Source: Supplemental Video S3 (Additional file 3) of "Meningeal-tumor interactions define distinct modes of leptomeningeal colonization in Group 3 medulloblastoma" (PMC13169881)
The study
The authors co-culture human medulloblastoma lines with primary human meningeal cells (HMCs, leptomeningeal fibroblasts) in serum-free, growth-factor-free DMEM/F12, to mimic nutrient-poor cerebrospinal fluid, and compare how tumor lines behave on the fibroblasts.

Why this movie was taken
It is one of four long-term live-cell movies of HMC-tumor co-cultures. HMCs are adherent and plated first; tumor cells, kept as suspension neurospheres, are added on top. The file has no descriptive caption. Four lines were used (D425, MED411, MED2112, CHLA-01-MED); by file order this is probably MED2112, but that is not certain. Single grey panel, transmitted light, apparently from the Incucyte SX5 system; there is no fluorescent marker, so cell types are not labelled. The printed clock runs from 0 d to 8 d, about 4 h per frame (inferred from the frame count). Field 1.51 x 1.10 mm; scale bar 400 µm.

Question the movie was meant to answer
How do the tumor cells and the meningeal cell layer behave and arrange themselves over days in co-culture?

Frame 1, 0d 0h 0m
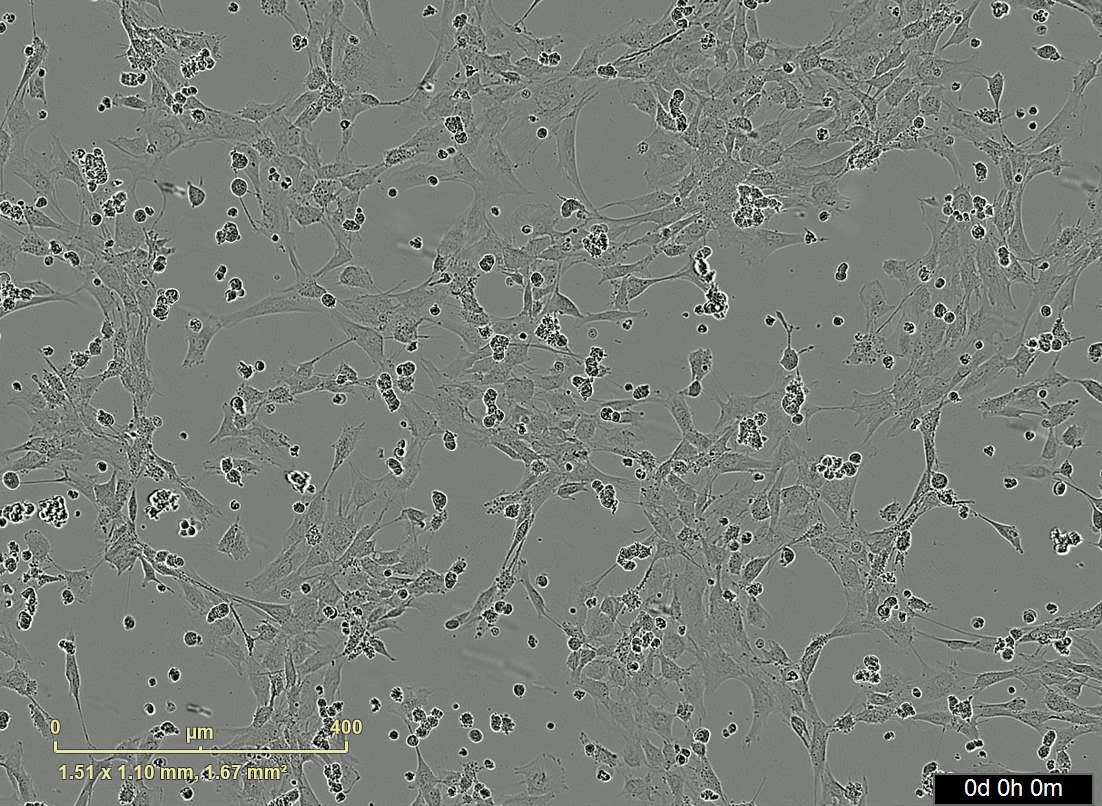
Two cell populations share this dish. The meningeal cells, leptomeningeal fibroblasts that in the body line the CSF space and secrete its collagen- and laminin-rich matrix, are the adherent partner: flat, thin cells about 50-100 µm long that grip the plastic and join into branching strands and sheets, with bare gaps still between them. The medulloblastoma cells, grown as floating neurospheres, are most likely the round, refractile cells of roughly 10-15 µm. Without a marker, some of these could be rounded, dividing or dying fibroblasts.

At the start, the tumor cells sit as singles and small clumps, on the fibroblasts and over bare plastic alike, and most remain round, so few have visibly spread. Some clumps are already grainy and ragged, which probably means that part of the inoculum is dying or blebbing.

The medium lacks serum and growth factors, so survival and adhesion signals must come largely from the cells themselves. In other work, melanoma cells in CSF needed human meningeal cells or their secreted factors to survive [PMC11228800], and added IGF1 made one medulloblastoma line stick better to laminin, fibronectin and human meningeal cells [PMC4891740]. The experiment asks whether the tumor cells attach to this layer, spread over it or regroup into spheres, and whether the fibroblasts hold their network, close the gaps or retract. A single frame cannot yet separate firm adhesion from simple settling.

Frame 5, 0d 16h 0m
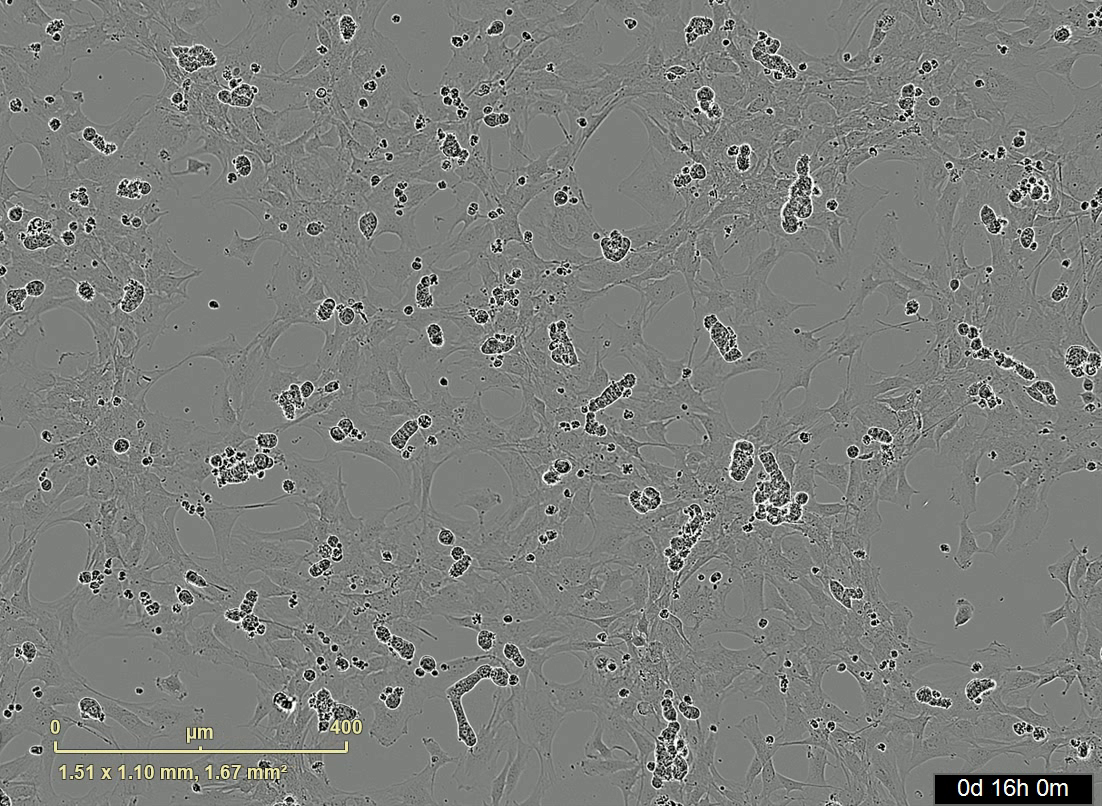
The two populations are sorting: the fibroblasts flatten into a thin, more continuous sheet, while the presumed tumor cells gather on top. Within the first 4-8 h the thick fibroblast strands loosen and their cells spread into the gaps, although some bare areas remain. At 8 h two cells in the central layer are rounded and held by long, straight fibers; by 12 h they are gone, so they were possibly fibroblasts in mitosis.

Tumor-cell singles become fewer as clumps merge into compact clusters, short rods and one bent rod about 150 µm long. Merging explains this better than growth, because many clusters are already larger by 4 h. Cell-cell adhesion, perhaps cadherin-based, probably outcompetes adhesion to the layer. The clusters shift and turn without flattening, carried by moving fibroblasts or crawling themselves.

Several ragged clumps have become compact, so raggedness at the start partly reflected loose packing; scattered granules still suggest some death.

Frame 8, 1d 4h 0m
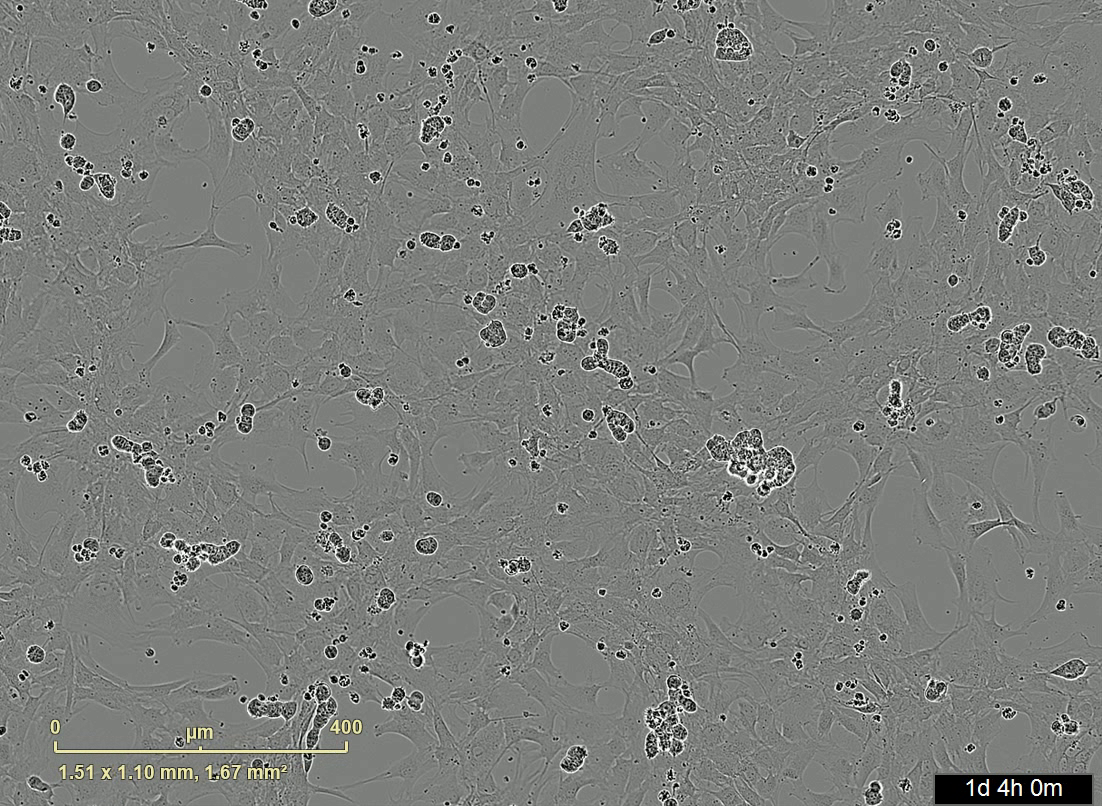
The tumor clusters keep coarsening, and their contacts with the fibroblasts still look weak. Right of centre, two neighbouring clusters join by 20 h, then round up over the next 8 h into one lobed mass just over 100 µm across, its lobes still distinct. Cell-cell adhesion and cortical tension probably drive this, as cells trade free surface for contact. The long rods behave the same way: they bend, then mostly shorten or break up by 1 d 4 h.

Another cluster of about 100 µm, in the upper right, is present at 1 d 0 h but gone from its place 4 h later, while the fibroblast layer beneath stays intact. The whole field is displaced by about 20 µm in the same interval, as it is in the study's other co-cultures, so plate handling probably dislodged it, which fits loose attachment. A few clusters now taper at one end, possibly a first anchor.

The fibroblasts extend long processes into bare areas, notably at lower right, and narrow some gaps while others stay open. Tumor mass is not clearly increasing, so rearrangement, not proliferation, explains the larger clusters.

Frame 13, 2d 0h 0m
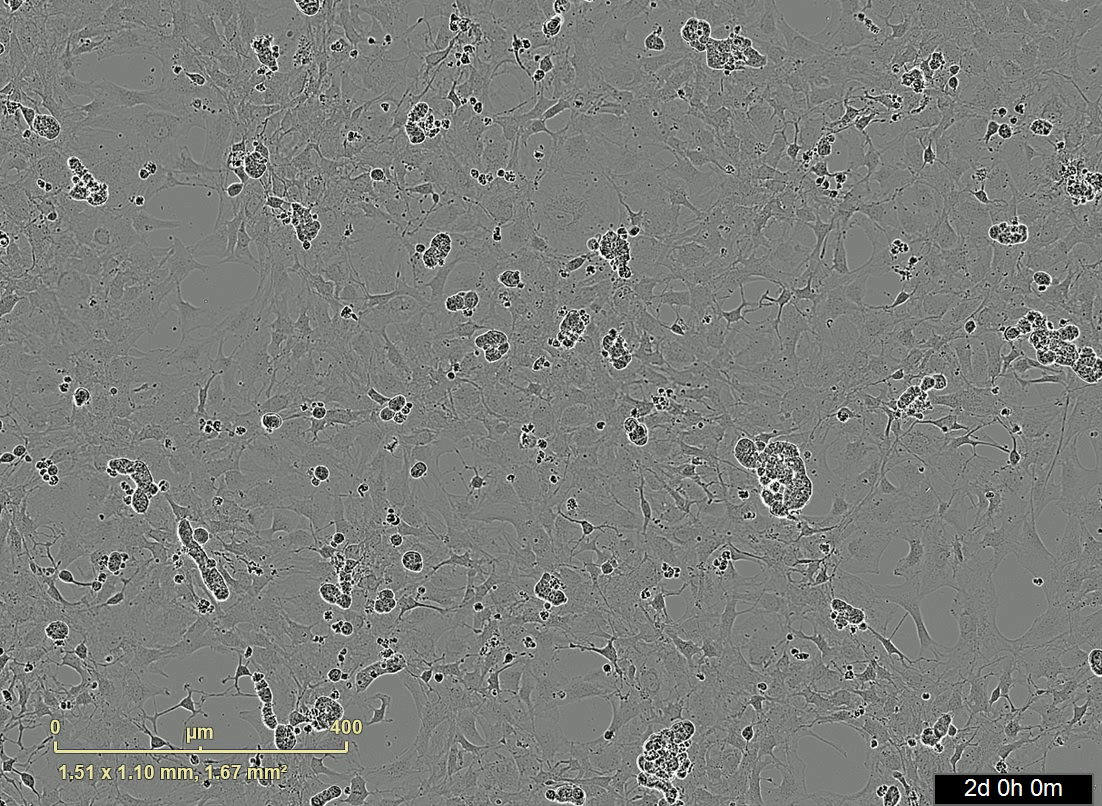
The fibroblast layer is changing state. From about 1 d 12 h, and widely by 2 d, compact, dark, star-shaped cells with thin branching processes appear among flat cells and beside gaps. These are probably fibroblasts retracting, leaving processes at their remaining adhesions; serum and growth-factor withdrawal is a plausible cause. Tumor cells that have attached and sent out neurite-like processes could look similar, but cells of the same kind are common at 2 d in two of the study's other co-cultures, which favours fibroblasts responding to the shared medium. The layer is not collapsing, because flat cells still cover most areas and have spread into some gaps.

Tumor clusters keep merging: two near the top edge join by 2 d, and those at far right become one chain-like mass. The large mass right of centre turns from lying flat to upright while staying lobed, so it moves as a unit without spreading. A loose row at lower left tightens into a rod about 120 µm long, correcting my suggestion that rods mostly shorten or break up. One central cluster shrinks, and a small sphere beside it turns into ragged granules by 1 d 20 h, probably through shedding or death.

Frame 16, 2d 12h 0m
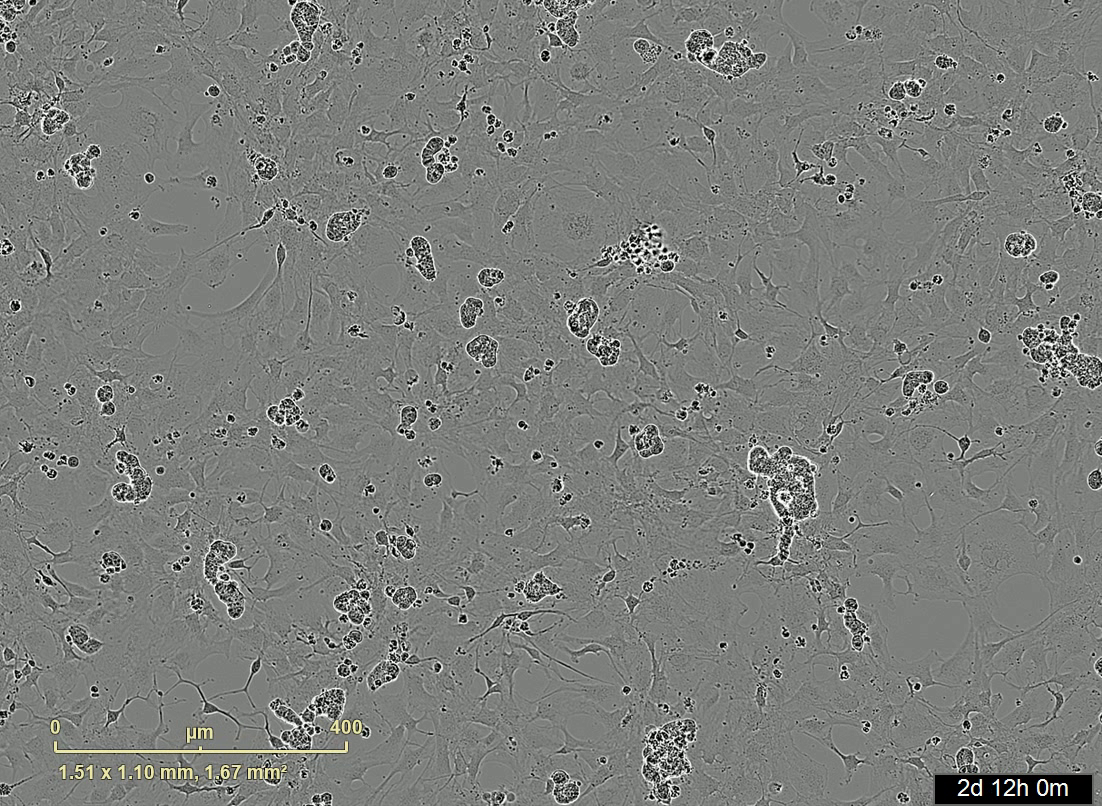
The tumor clusters now diverge: most stay cohesive, but a few loosen where they meet the fibroblasts. One central cluster, still partly compact at 2 d 4 h, opens into separate round cells by 2 d 8 h and is a low, grainy patch about 100 µm wide by 2 d 12 h. Loss of cell-cell adhesion through death is plausible, though cells dispersing onto the layer would look similar. The left part of the far-right chain also becomes granular.

The large lobed mass gathers loose cells along its lower edge by 2 d 8 h, and by 2 d 12 h these form a narrow stalk about 60 µm long ending on the layer. This could be a tether under tension or a file of cells leaving; its body still does not flatten.

Elsewhere compaction continues: two central clusters come into contact, and the lower-left rods shorten and thicken. Star-shaped fibroblast-like cells change shape and position within 4 h, so many are motile rather than simply retracting. Several gaps persist.

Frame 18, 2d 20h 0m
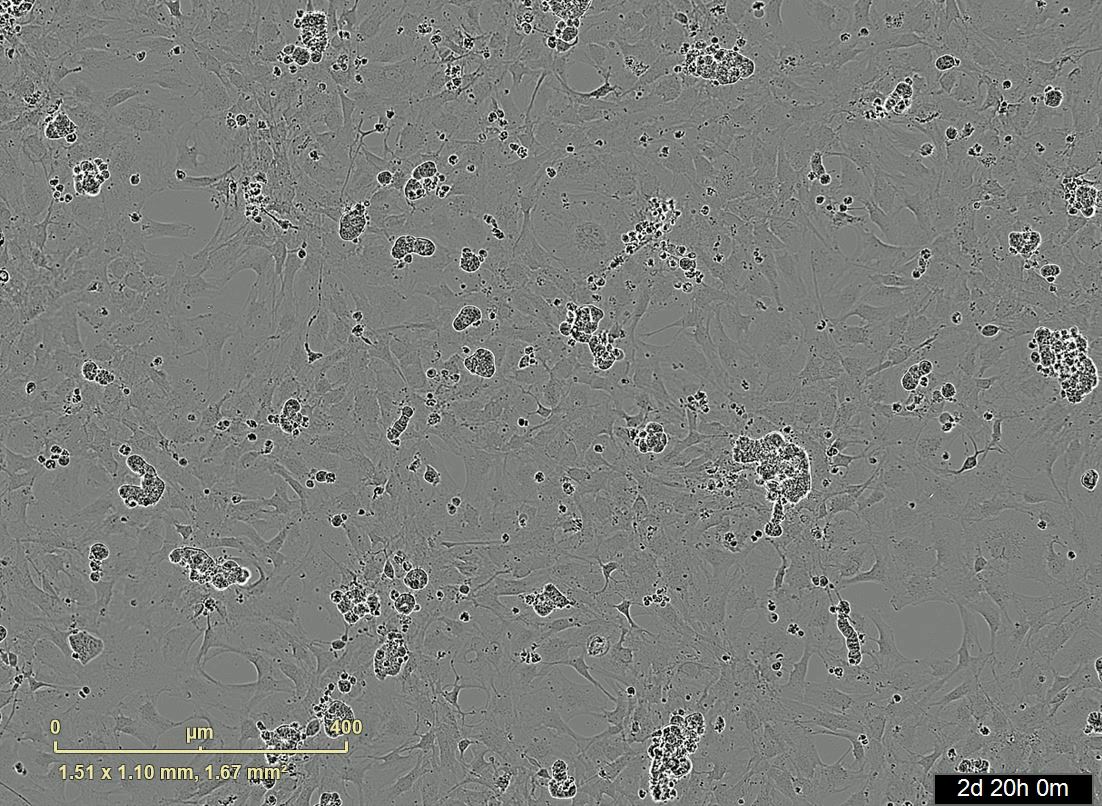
The tumor clusters are losing their smooth outlines, yet loosening does not always lead to dispersal. Two neighbouring central clusters become knobbly, with single round cells at their edges, while the opened cluster above them is drawn into strings of separate cells. Dispersal along the layer, or dragging by moving fibroblasts, explains the strings better than simple disintegration, although some cells may be dying.

The granular part of the far-right chain instead closes up with its neighbour into one mass about 100 µm across, so its loosening was not a steady one-way loss, although many of its cells still stand out individually. The large lobed mass spreads sideways, its smooth lobes merging into a grainy outline. Its stalk retracts toward the body and now ends in a small knot of cells, favouring a tether over cells steadily leaving.

Dark, star-shaped cells become fewer, notably at lower left. If they are fibroblasts, many have probably flattened again, making their compact shape reversible. Smooth, rounded edges around the remaining gaps suggest that the sheet is under tension.

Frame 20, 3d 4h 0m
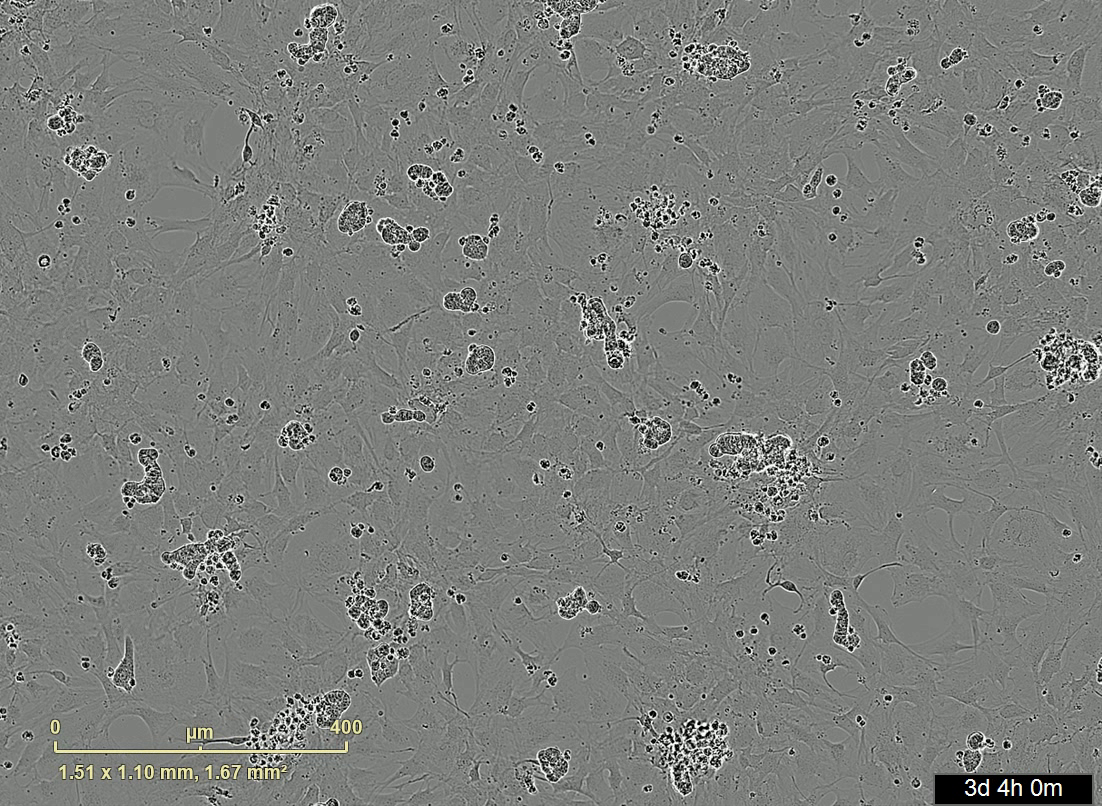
Loosening now affects most of the largest tumor clusters, while many smaller ones stay compact. The big lobed mass right of centre begins to come apart on its lower side by 3 d 0 h; by 3 d 4 h a compact band about 100 µm long remains above a field of separate round cells. Its stalk has merged into that field, so my tether reading is weaker. The large clusters at the bottom centre and lower left open similarly, the latter beside an intact sphere.

Weakened cell-cell adhesion is the likely common step, possibly through nutrient stress or death inside larger clusters, or competing adhesion to the fibroblasts. The freed cells remain round and close by, so this is not clear invasion. The earlier strings have drawn back into a loose patch, arguing against steady dispersal, while the two knobbly central clusters fuse into one elongated body.

Fibroblasts cover the lower-left gap, yet a rounded gap opens near the fused clusters, so the sheet is still remodelling.

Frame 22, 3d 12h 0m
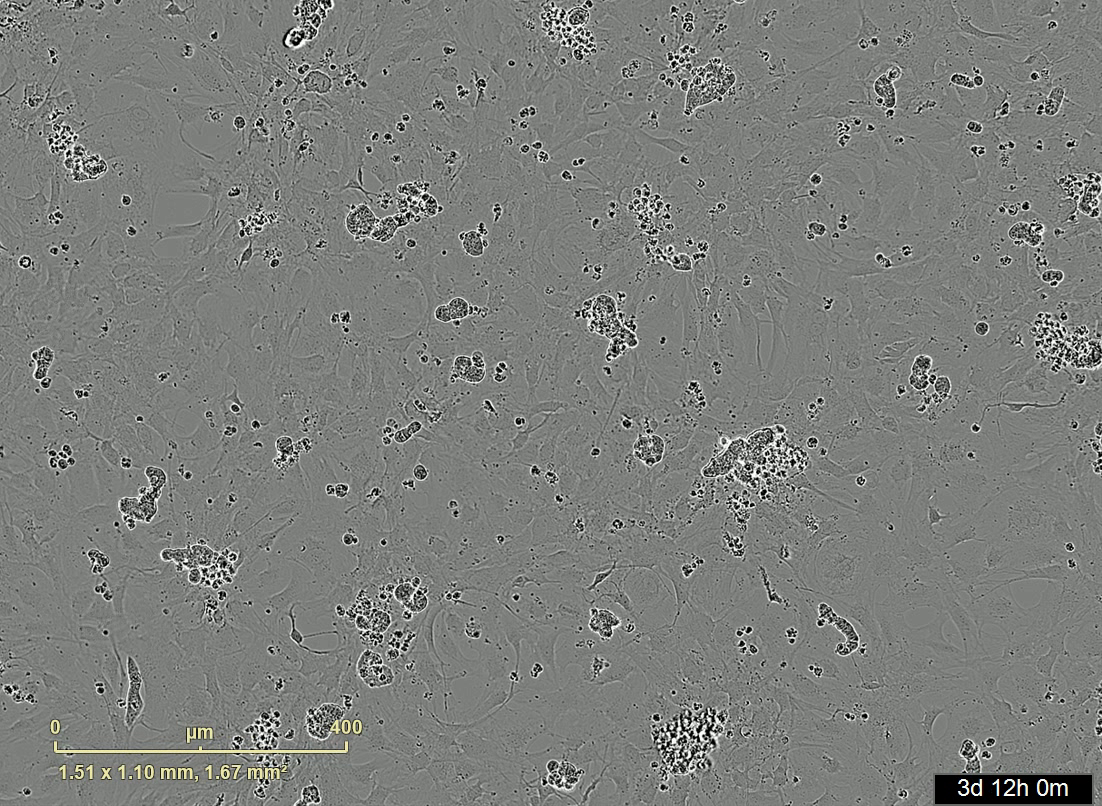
The tumor clusters now separate into compact cores and loose margins rather than dissolving altogether. The lobed mass right of centre keeps a smooth, roughly 100 µm band that turns, while its freed cells stay heaped against one side. The far-right mass opens on its left by 3 d 8 h but stays denser on its right, and the top-edge cluster loosens around a small core.

Differential adhesion could produce this: cells that still bind strongly contract together and exclude weakly adhesive neighbours. Those neighbours may be dying or stressed, but shape alone cannot show viability; in colon cancer spheroids, cells excluded as round singles had lost adhesion molecules yet could be grown on as sublines [PMC5773514].

Cohesion clearly persists elsewhere. Loose clumps in the upper right pack into a short rod by 3 d 8 h, three clusters left of centre join into one chain, and the fused central body begins to round up.

Near the far-right mass, a fibroblast-like cell stretches from about 60 to 110 µm in 4 h. A single round cell, probably a tumor cell, stays at the tip of its process and moves about 30 µm with it, so at least this cell is physically held by the layer. Fibroblasts cover much of the large lower-right gap, while upper-left gaps persist.

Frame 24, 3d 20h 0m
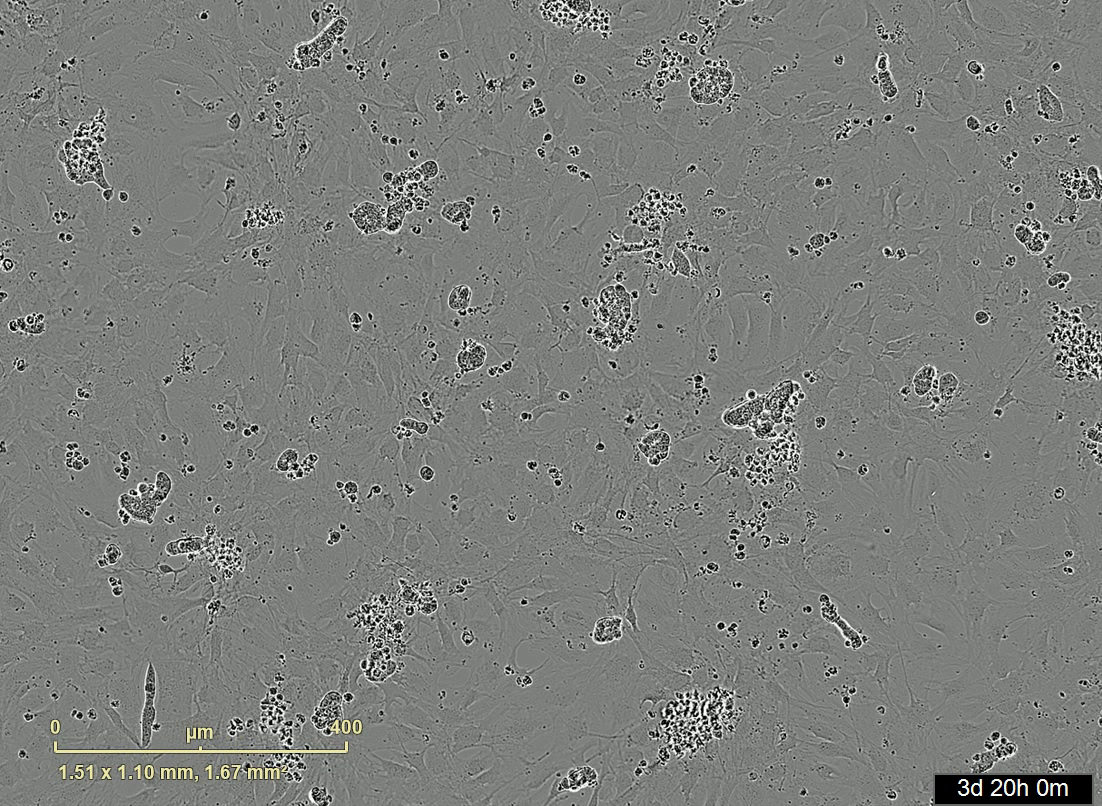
The tumor clusters keep sorting into tight cores and loose margins, and two cores now separate clearly from their loose cells. Right of centre, the smooth band, still about 100 µm long, bends and shifts upward, leaving a patch of separate round cells below it. The top-edge core contracts from a pointed body into a sphere about 60 µm across by 3 d 16 h, with loose cells beside it. Strong adhesion and cortical tension within the cores would explain both, supporting differential adhesion.

Not every core survives: the denser right side of the far-right mass opens too, and the lobed cluster left of bottom centre turns largely granular between 3 d 16 h and 3 d 20 h. Stress or death probably contributes, but without a viability marker this is a guess.

Smaller clusters still compact, such as the group left of the far-right mass, now two smooth bodies.

The stretched fibroblast-like cell keeps its long processes at 3 d 16 h, then draws into a compact body by 3 d 20 h and pulls the round cell at its process tip back about 35 µm, until it rests against the body. The fibroblast thus exerts force through this contact, while flat fibroblasts still cover most of the field.

